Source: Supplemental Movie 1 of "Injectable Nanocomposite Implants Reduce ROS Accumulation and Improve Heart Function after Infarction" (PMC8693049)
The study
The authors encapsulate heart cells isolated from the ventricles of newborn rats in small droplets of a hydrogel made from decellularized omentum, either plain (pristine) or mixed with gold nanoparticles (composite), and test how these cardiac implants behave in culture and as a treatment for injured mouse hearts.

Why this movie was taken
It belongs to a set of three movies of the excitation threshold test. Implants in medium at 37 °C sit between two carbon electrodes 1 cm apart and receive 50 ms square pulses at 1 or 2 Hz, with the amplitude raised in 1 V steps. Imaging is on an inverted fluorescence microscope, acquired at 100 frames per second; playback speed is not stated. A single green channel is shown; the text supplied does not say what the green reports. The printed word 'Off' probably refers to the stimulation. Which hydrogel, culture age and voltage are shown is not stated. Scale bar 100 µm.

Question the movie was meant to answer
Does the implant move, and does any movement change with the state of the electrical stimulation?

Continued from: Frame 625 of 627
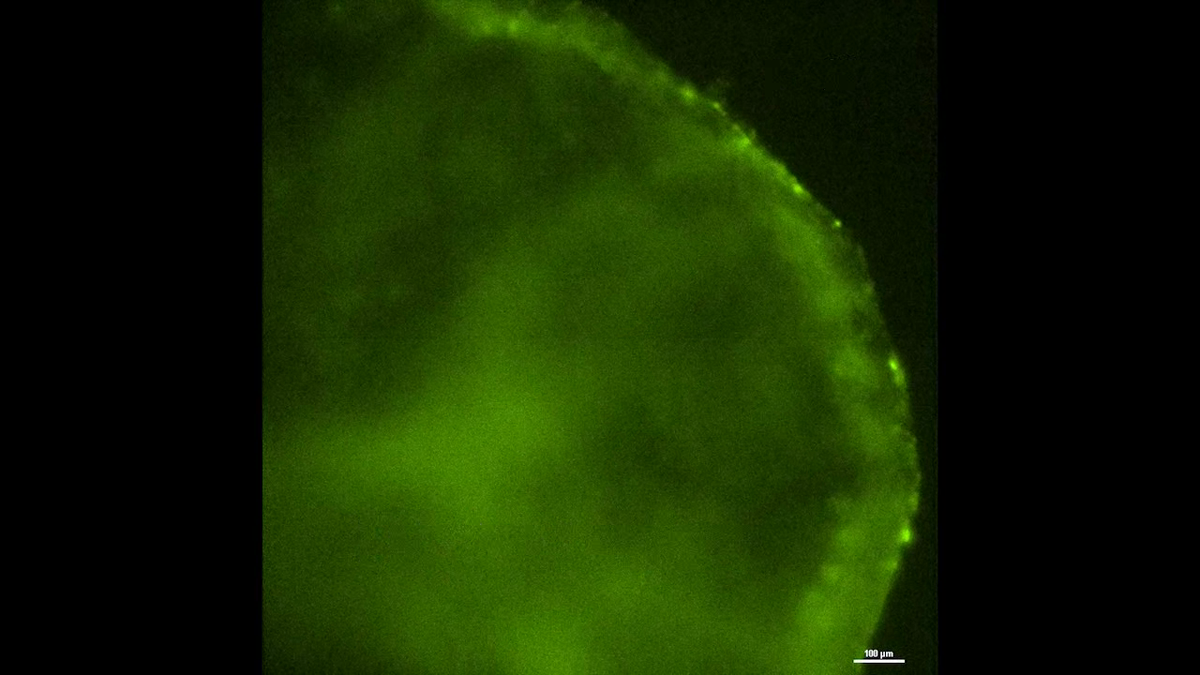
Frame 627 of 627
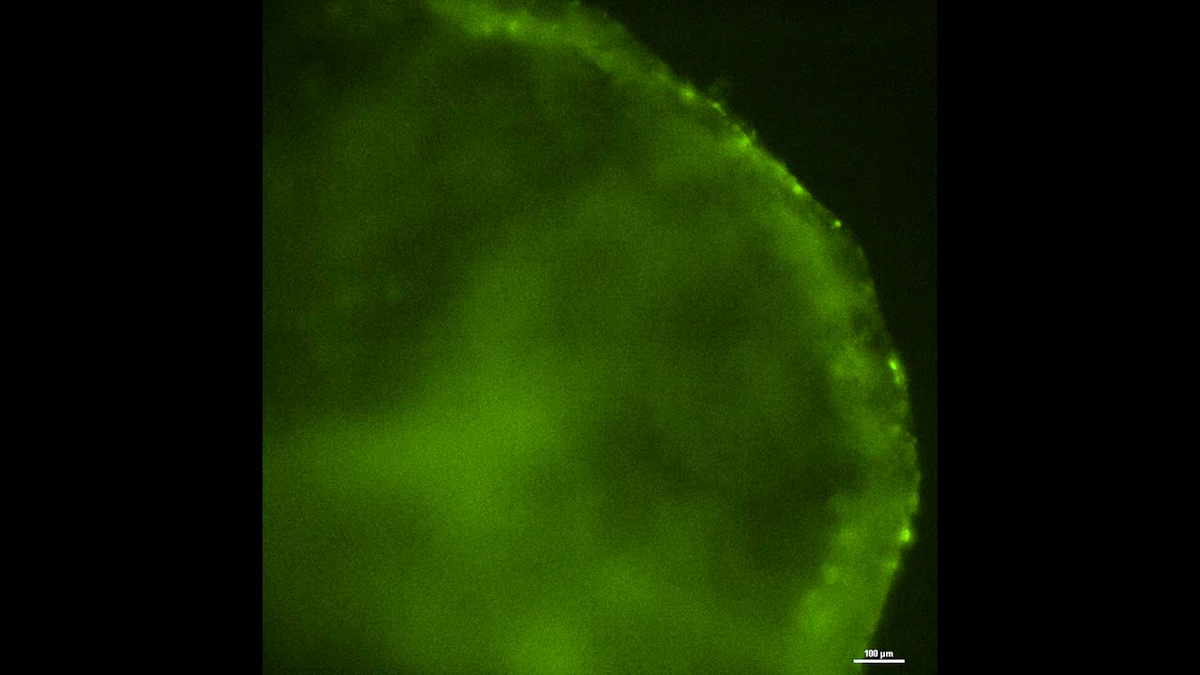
The implant ends the record at rest: the rim cells and the margin hold their positions, and the diffuse patch in the interior stays in place without a coordinated rise in signal. Its finer, sharper grain is compression, so nothing here suggests calcium release or excitation passing through deeper cells.

The last frames add no new test of the tissue, and the answer for this plain-gel droplet stands: it moves with the pulses at 1 and 2 Hz and is still without them. Pulses at this unstated voltage recruit the visible myocytes together, though the delay along the rim suggests that coupling is slow. Whether gold lowers the threshold or speeds the spread can be judged only against composite implants, with the voltages known.

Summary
This plain omentum-gel droplet carries neonatal rat ventricular cells, and it beats only when paced. It rests for 5 s (frames 5–123), gives five beats at "1 Hz" (from frame 125), rests (253–373), gives ten at "2 Hz" (from 375), and rests again (from about 503). In each beat, groups of cells in the band beneath the rim, with a few deeper inside, brighten by about 20%, and the margin then pulls in by 1–2 µm. The signal peaks about a tenth of a second before the shortening, so it probably reports calcium: the field fires the membrane, calcium rises, and myosin pulls on the gel. At 1 Hz the tissue nearly relaxes between pulses. At 2 Hz the signal stays about 13% above rest and the twitch falls from about 2.2 to 1.3 µm, as expected when calcium has less time to be cleared. The beats, 25 movie frames apart at 1 Hz, show real-time playback at 40 ms per frame. Frames 1–3 show a contracted state, probably a still from a paced stretch.

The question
Yes: the implant moves, and its movement follows the stimulation. Five twitches at 1 Hz and ten at 2 Hz match the pulses expected in 5 s each; frames 123, 131, 149 and 155 show rest, shortening, relaxation and the next beat, and frames 373, 381 and 393 show the same for 2 Hz. No tissue-wide beat occurs in the three unstimulated periods, about 15 s in all. The movements are easy to miss because they are small. The movie shows capture at both rates in plain gel, but not the threshold, because the voltage is not given and no failing step is shown. The two composite implants filmed the same way also move with 1 Hz pulses, so capture alone does not separate the materials.

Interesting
Every beat starts in the same stretch of rim band beside the cluster and reaches the rim about half a millimetre away some 60 ms later at 1 Hz and 95 ms at 2 Hz. Slow conduction through sparse gap junctions would do this, but so would groups with different thresholds or slower calcium release, and a few deep groups also fire early. I am confident of the order, less of its cause. Voltage-dye mapping with pacing from one point, a gap-junction blocker and connexin 43 staining would test it.

About 1.3 s after the 1 Hz train, a patch some 40 µm wide in the cluster fires alone, as strongly as in a paced beat, without moving the margin (frames 285–310). It may be a calcium wave in one or a few loaded, poorly coupled myocytes. I am confident of the event, moderately of this reading. Confocal calcium imaging with ryanodine would decide.

No tissue-wide spontaneous beat appears here, although one gold-containing implant shows two such beats in its unstimulated periods. Pacemaking cells may be fewer, or held silent by neighbours; with one droplet of each kind, confidence is low. Long unpaced recordings of many droplets would test it.

